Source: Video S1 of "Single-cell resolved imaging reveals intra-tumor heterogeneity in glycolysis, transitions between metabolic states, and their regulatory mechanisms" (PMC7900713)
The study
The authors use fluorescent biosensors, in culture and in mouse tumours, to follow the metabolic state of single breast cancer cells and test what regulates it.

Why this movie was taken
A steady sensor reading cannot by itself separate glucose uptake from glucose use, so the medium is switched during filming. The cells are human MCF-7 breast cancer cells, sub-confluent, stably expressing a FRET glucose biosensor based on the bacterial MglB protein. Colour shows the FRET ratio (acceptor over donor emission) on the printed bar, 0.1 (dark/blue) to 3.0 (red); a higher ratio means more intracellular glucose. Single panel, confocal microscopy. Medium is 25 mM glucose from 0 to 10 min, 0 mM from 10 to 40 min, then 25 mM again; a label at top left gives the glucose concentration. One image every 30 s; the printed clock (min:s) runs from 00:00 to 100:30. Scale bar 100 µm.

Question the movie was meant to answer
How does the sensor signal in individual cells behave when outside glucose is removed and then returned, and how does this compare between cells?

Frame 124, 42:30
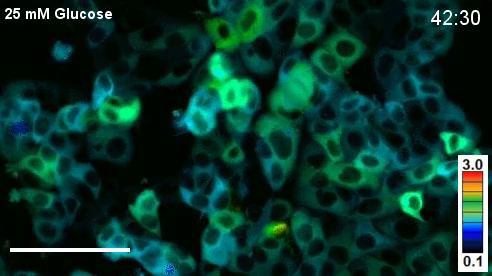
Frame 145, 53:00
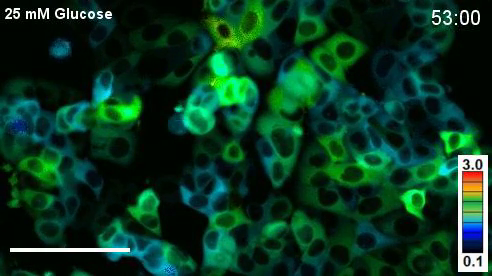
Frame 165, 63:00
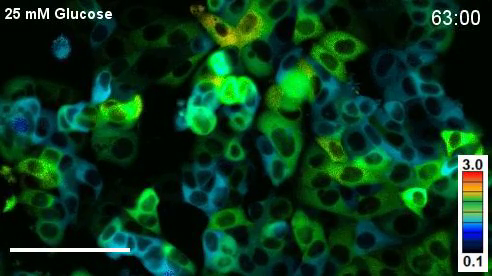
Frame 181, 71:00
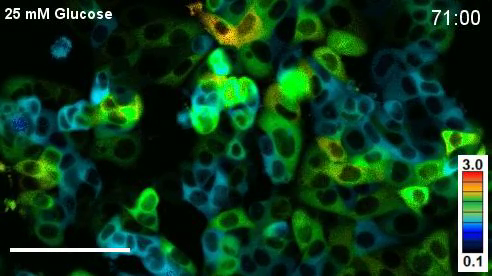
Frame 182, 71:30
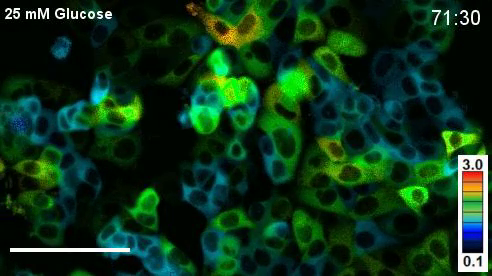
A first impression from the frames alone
Emptying takes minutes, but refilling has a quick small step followed by a climb lasting over 40 minutes. Seen: most of the fall occurs in roughly ten minutes, while the rise begins by 41:00 and continues past 85:00. Known: a GLUT1-type carrier facing 25 mM glucose should be near saturation at once, so a simple transport-and-consumption balance should normally settle quickly. Inference: the slow phase may report a changing rate, such as hexokinase use slowly falling as its product recovers, or transporters returning to the surface, rather than filling at fixed rates. Donor bleaching could add upward drift, though falling and flat neighbours argue against a uniform drift.

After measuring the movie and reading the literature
Breast cancer cells refill with glucose slowly
When glucose was taken away and given back, about half of the measured image patches showed a sugar signal that fell within about 14 minutes but, after a small early rise, took over 40 minutes to climb back, and only about half way; the paper's own graphs already show this.

The tests that would settle the cause, a transporter blocker during refilling and calibrated raw channels, cannot be run on this movie; the mechanism is untested. The behaviour itself is there. In 155 of 301 image tiles the sensor ratio falls by 80% in about 14 min after glucose removal, and on return needs 31 min to reach 80% of a final level that is only 57% of the way back. About a quarter of the gain is still to come at 71 min. The other 146 tiles refill little or not at all, which argues against bleaching.

The early step is less secure. Locally it stands out: 0.049 in refilling tiles against 0.007 elsewhere, placebo SD 0.003. But it is weak in tracked patches, coincides with the start of a focus change, is not graded by class among refillers, and a single exponential describes the whole refill as well. The scratch movie is cleaner: a one-frame jump of 0.02 to 0.13, graded with starting level, then a long climb in 430 of 438 tiles. Its baseline was drifting upward before the swap, so its last part and its overshoot may be drift. One plausible colour mapping removes the half-time asymmetry, so I rely on the authors' true-ratio plots for it.

The reader argued that fixed transport and use should settle quickly. That is too strong. If hexokinase is nearly saturated and use is close to maximum influx, filling is driven by a small excess while emptying runs at use plus efflux; a fixed-rate calculation then refills about twice as slowly as it empties, though not when use is a small share of influx. The koningic acid data fit: with glycolysis blocked the drop shrinks to about 0.2 and refill goes higher, yet still takes tens of minutes.

Fixed rates are not the whole story. Their fits are worse, the scratch climb is nearly linear for 20 min, and the sub-confluent tiles level off below their start. A slow change after starvation remains possible, and CHO cells show one in hexokinase II, but the fitted changes have opposite signs in the two movies.

Figures 1E, 7D and S1J already plot this; I found no discussion of it in the passages read, and did not open S7C. It is real, seen in two movies, and largely ordinary; the incomplete recovery is the part worth following up.

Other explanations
1. Changing use (hexokinase/G6P, glycogen) or influx (transporter traffic) as the main cause, the reader's proposal: ~35%. For: better fits in both movies, linear climb in mmc5, incomplete recovery here. Against: fits remain imperfect, parameters hit bounds, signs conflict; no blocker or transporter data.
2. Slow medium exchange for the slow phase: ~5%. Against: in mmc5 the higher classes fall 0.2-0.4 in the first minute after removal and jump in one frame on return.
3. Early step as focus/background artefact: ~30% in the main movie, ~10-15% in mmc5. For: items (a)-(d) above; in mmc5 even the lowest class (24 tiles) shows -0.018 and +0.021 at the swaps, and step also correlates with brightness (t 3.3; -4.0 in the main movie, opposite sign); in Figure S1J low cells appear to rise on glucose removal. Against: near zero in main-movie non-refillers; in both movies it correlates with starting ratio over all tiles at fixed brightness (t 19 and 6.9); visible in Figure 7D.
4. Bleaching or drift: <5% as cause of the main-movie climb, where non-refillers have median slope -0.0004/min at 71-86 min. In mmc5 the pre-swap drift (~0.007-0.010/min) is as large as the late slope after ~70 min (0.005-0.008/min), so its last part and overshoot may be drift; its earlier slope (~0.02/min) is not.

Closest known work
Nearest: PMC7900713 (source, opened): plots the same asymmetry, incomplete refill and step, without a kinetic explanation. Left as new: only the remark that a fixed balance can give much of the shape, and the measured step size.
PMC3052386 (passages opened): CHO cells, glucose FRET sensor. Same: in native cells clearance after removal is dominated by metabolism, not efflux; 30 min without glucose dissociates hexokinase II from mitochondria and slows clearance, a precedent for use changing with starvation. Differs: native uptake time constant 33 s, not ~30 min; overexpression; lower use would speed, not slow, refilling.
PMC3230527 (passages opened): HepG2/HEK sensors; accumulation limited by GLUT level, asymmetric influx/efflux described for the ER. Differs: compartment and concentration range.
PMC8933717 (passages opened): single-cell traces after 25 mM glucose to starved adipocytes; insulin responses fitted by one exponential. No emptying/refilling comparison.
PMC4227192 (passages opened): 3T3-L1; glycogen synthesis affects cytosolic glucose; no two-phase refill in passages read.

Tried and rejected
Step+exponential and two-exponential fits of the whole refill did not beat one exponential. Free mechanistic fits were degenerate; refits with assumed constants were also imperfect and hit the sensor-range bound. Tracking followed only 62-66 patches, so tiles were the main measure; tiles mix cells as they move. Three colour mappings tried: two keep the asymmetry, one removes the half-time asymmetry in both movies. Eight of ten literature searches used; absence from print is not established.

